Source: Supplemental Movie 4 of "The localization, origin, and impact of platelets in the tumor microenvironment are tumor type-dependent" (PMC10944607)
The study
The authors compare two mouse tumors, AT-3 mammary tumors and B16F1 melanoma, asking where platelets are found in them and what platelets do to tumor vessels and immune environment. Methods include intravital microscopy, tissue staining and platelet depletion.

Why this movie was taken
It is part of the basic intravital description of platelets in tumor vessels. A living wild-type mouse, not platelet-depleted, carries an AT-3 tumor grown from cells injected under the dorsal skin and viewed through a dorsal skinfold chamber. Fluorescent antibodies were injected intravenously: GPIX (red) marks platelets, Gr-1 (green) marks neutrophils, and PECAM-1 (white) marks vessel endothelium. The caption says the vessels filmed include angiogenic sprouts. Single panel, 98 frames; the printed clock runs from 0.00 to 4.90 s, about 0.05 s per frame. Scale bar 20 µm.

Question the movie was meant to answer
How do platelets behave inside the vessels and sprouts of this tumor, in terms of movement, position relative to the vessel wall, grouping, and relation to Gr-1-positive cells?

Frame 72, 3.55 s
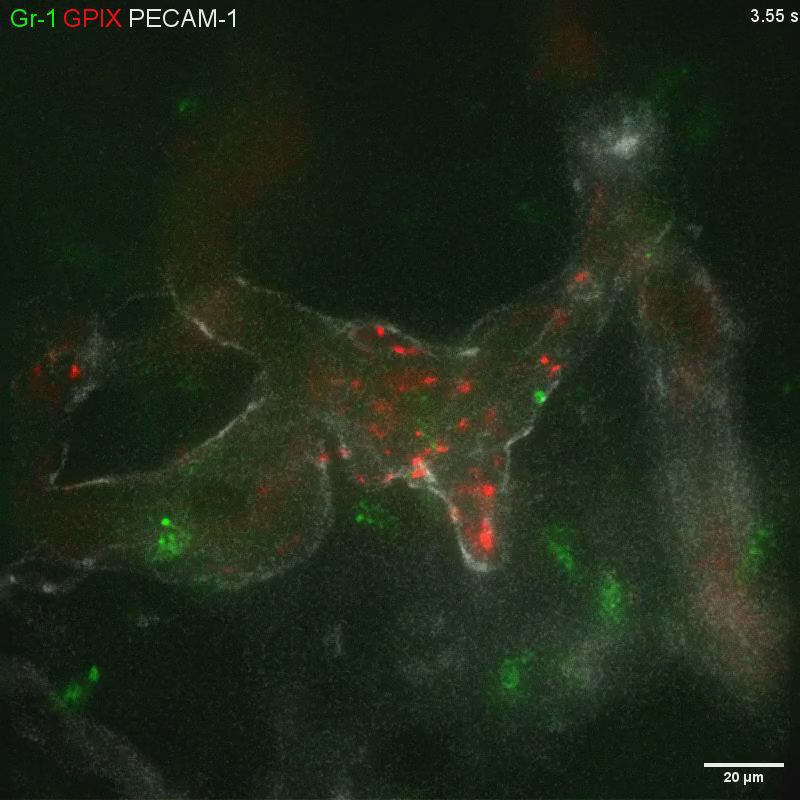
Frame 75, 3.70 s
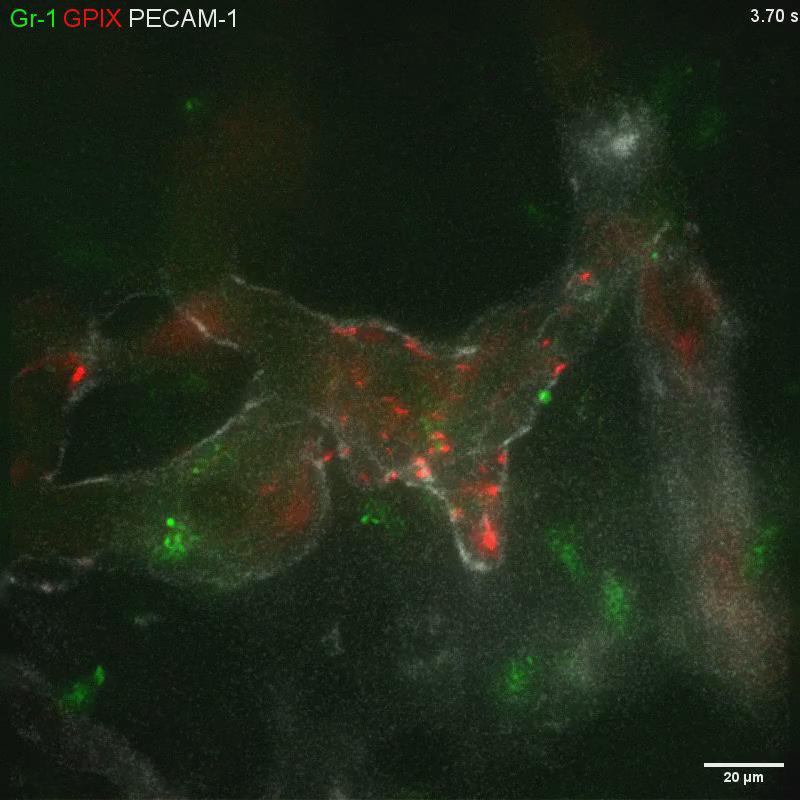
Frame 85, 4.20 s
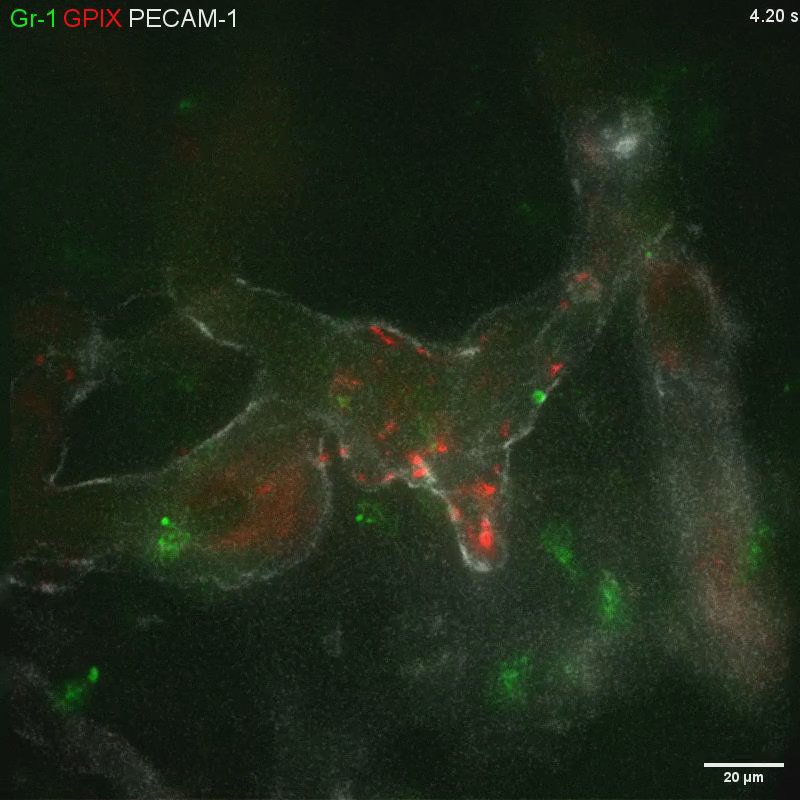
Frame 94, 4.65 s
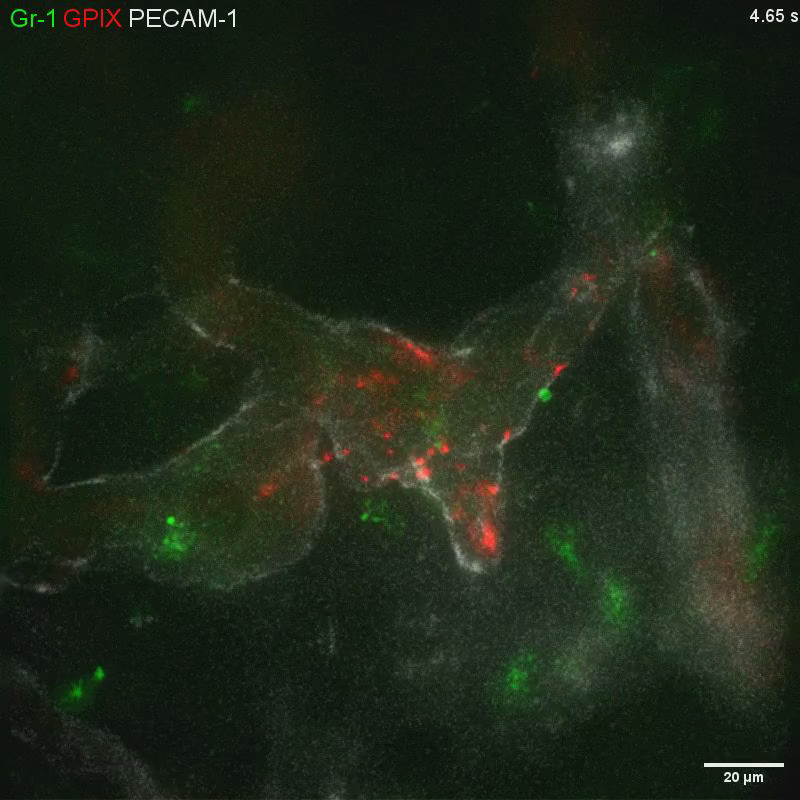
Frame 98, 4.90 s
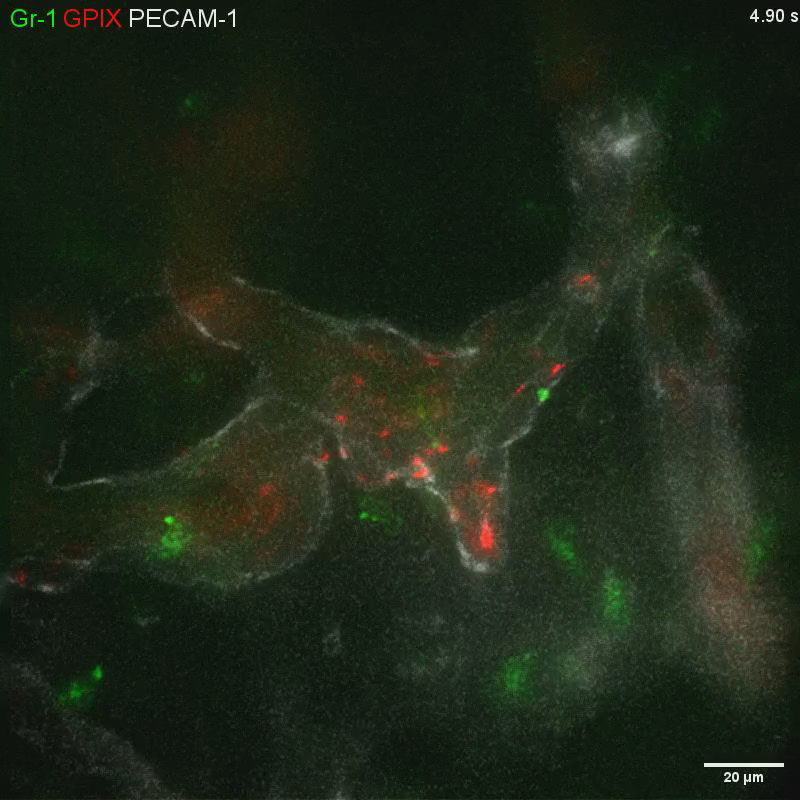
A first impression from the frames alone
The incoming Gr-1 object seems to travel with a GPIX companion: candidate circulating platelet-neutrophil pair. Seen: at 4.20 and 4.25 s a GPIX blob lies roughly 5 µm center to center from the small Gr-1 object. Both advance by similar amounts, about 3 µm in one frame, and keep nearly the same relative position. Compact GPIX spots are also close to the Gr-1 signal at 4.40 s, but their identity is uncertain. The notes follow this Gr-1 object without mentioning the companion. Known: platelet-leukocyte conjugates circulate in inflammation and cancer. Inference: this could be a conjugate already formed upstream, a different relation from the wall contacts the notes emphasize. The weakness is that the co-movement is clear in only two sampled frames, no companion is obvious at 4.15 s, and two cells on neighboring streamlines would also move together briefly.

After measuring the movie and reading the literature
Apparent platelet-neutrophil pair is mostly a fixed spot
A faint Gr-1-positive object drifting through a tumor vessel seemed for two frames to carry a platelet with it, but the bright spot beside it sat at a place where platelet signal is present in 96 of the movie's 98 frames, and no companion was found at the same offset in the five frames from 4.35 s.

What cannot be tested comes first: one widefield plane gives no depth, and no bond between cells can be seen. The other movies opened were viewed, not measured.

In this AT-3 tumor vessel a faint Gr-1-positive object crosses the junction in frames 83-94. At 4.20 and 4.25 s GPIX lies 5.6 and 6.4 µm from it. The first reader read this as a possible platelet-neutrophil pair formed upstream.

The closeness is real; the pair is not supported. The bright red spot lies where GPIX is present in 96 of 98 frames, a straight line in the kymograph. Its compact peak has the same coordinates in both frames while the Gr-1 object moves 3.5 µm. A fixed spot alone is not the whole story: brightness as in frame 86 occurs in only 2 of 98 frames, and a diffuse red patch was passing, so moving GPIX probably overlapped it.

Does anything stay with the object? At the companion's offset, red is near zero in 5 of 5 frames from 88 to 92, where a spot of frame-86 strength, or about half of it, would have been measured. Frame 87 is unclear for a dim companion, and a very dim one would be missed throughout. Red on the object itself is raised in several frames but does not exceed time-shifted copies of the path overall (p 0.61). The most plausible linked red track separates from 5.6 to 10.2 µm, though its first step was slower than the Gr-1 object and the linking is uncertain. A two-frame match arises on 95% of shifted paths.

One measurement warns against a wider claim. A second moving Gr-1 signal, in frames 36-43, has a GPIX spot 2.7-3.7 µm away for five frames, with broadly similar steps, before the gap opens to 4.5-5.6 µm. Shifted copies match the five-frame run in 2 to 11 of 84 cases, depending on tolerance. Picked after looking, it is only suggestive, but it is a better candidate than the event reported, and the paper's Fig. 3 appears to show it unmarked. So I reject the pair for frames 85-89 only, 1 event of 2 tracked.

The paper describes individual adherent platelets and adherent platelet-neutrophil complexes, not flowing ones, in the passages read. Circulating aggregates are known from blood cytometry, even in control mice, so a true pair would be a modest result.

Conclusion: a fixed GPIX spot plus passing GPIX, about 90%. Wall attachment, cell identity and the cause of the different speeds are inferred.

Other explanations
1. Stable circulating pair: about 4%. For: two close frames; red on the Gr-1 object itself is 17 and 10 above local in frames 85-86 and 8.5, 11.2 and 7.0 above it in frames 90, 91 and 93. Against: over frames 83-94 the mean, 3.6, does not exceed time-shifted copies of the path (7.1; p 0.61), and only 5 of 12 frames exceed the null median; frame 86 alone has uncorrected p 0.06. Empty offset in frames 88-92.
2. Brief collision or separating contact: about 5%. For: faint blob 2.0 µm away in frame 86. No shared motion shown.
3. Encoding or channel-timing artefact: about 1%. Channel sequence is not given in the Methods; spot and track are each continuous.
CHANCE: a run of two or more frames with some red blob keeping station (1.5 µm per frame, within 7 µm) occurs on 95% of time-shifted copies of this path; the real path gives 2. The null is crowded with platelets, so it shows weak evidence, not absence.
COUNTEREXAMPLE ELSEWHERE, frames 36-43: another moving Gr-1 signal has a GPIX spot at 3.7, 2.9, 3.1, 2.7, 3.3 µm in frames 36-40, with broadly similar steps (2.1, 1.3, 1.0, 1.7 against 1.9, 2.1, 0.9, 1.6 µm), then 4.9, 4.5, 5.6 µm. A 5-frame run is matched by 5 to 11 of 84 shifted copies at 1.5 µm tolerance and 2 of 84 at 1 µm. Chosen after looking, Gr-1 weak from frame 40 (3.6 times noise) and the gap opens: suggestive only. It does not bear on frames 85-89, but flowing pairs cannot be ruled out for the whole movie.

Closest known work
Nearest opened: PMC10944607 (source; passages, Fig. 3, supplement). Same: individual adherent platelets, and adherent platelet-neutrophil complexes in B16F1. Differs: no circulating pair claimed.
PMC8855805 (passages opened): circulating platelet-neutrophil aggregates by flow and imaging cytometry, 23.2% in control mice. Same proposed entity, different disease and method.
PMC10906226, PMC6706802: search summaries only, not opened.
Left as new: nothing from frames 85-89.

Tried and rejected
Co-moving GPIX stack with time-shifted null: real stack lower than nearly all nulls (p 0.98), but an added companion of amplitude 60 gave only p 0.31, so it is insensitive and not used. My first reading that the spot's left shift came from overlap is withdrawn: the shift occurs in 19 of 98 frames. My first report left frames 34-42 unfollowed; they are now measured.

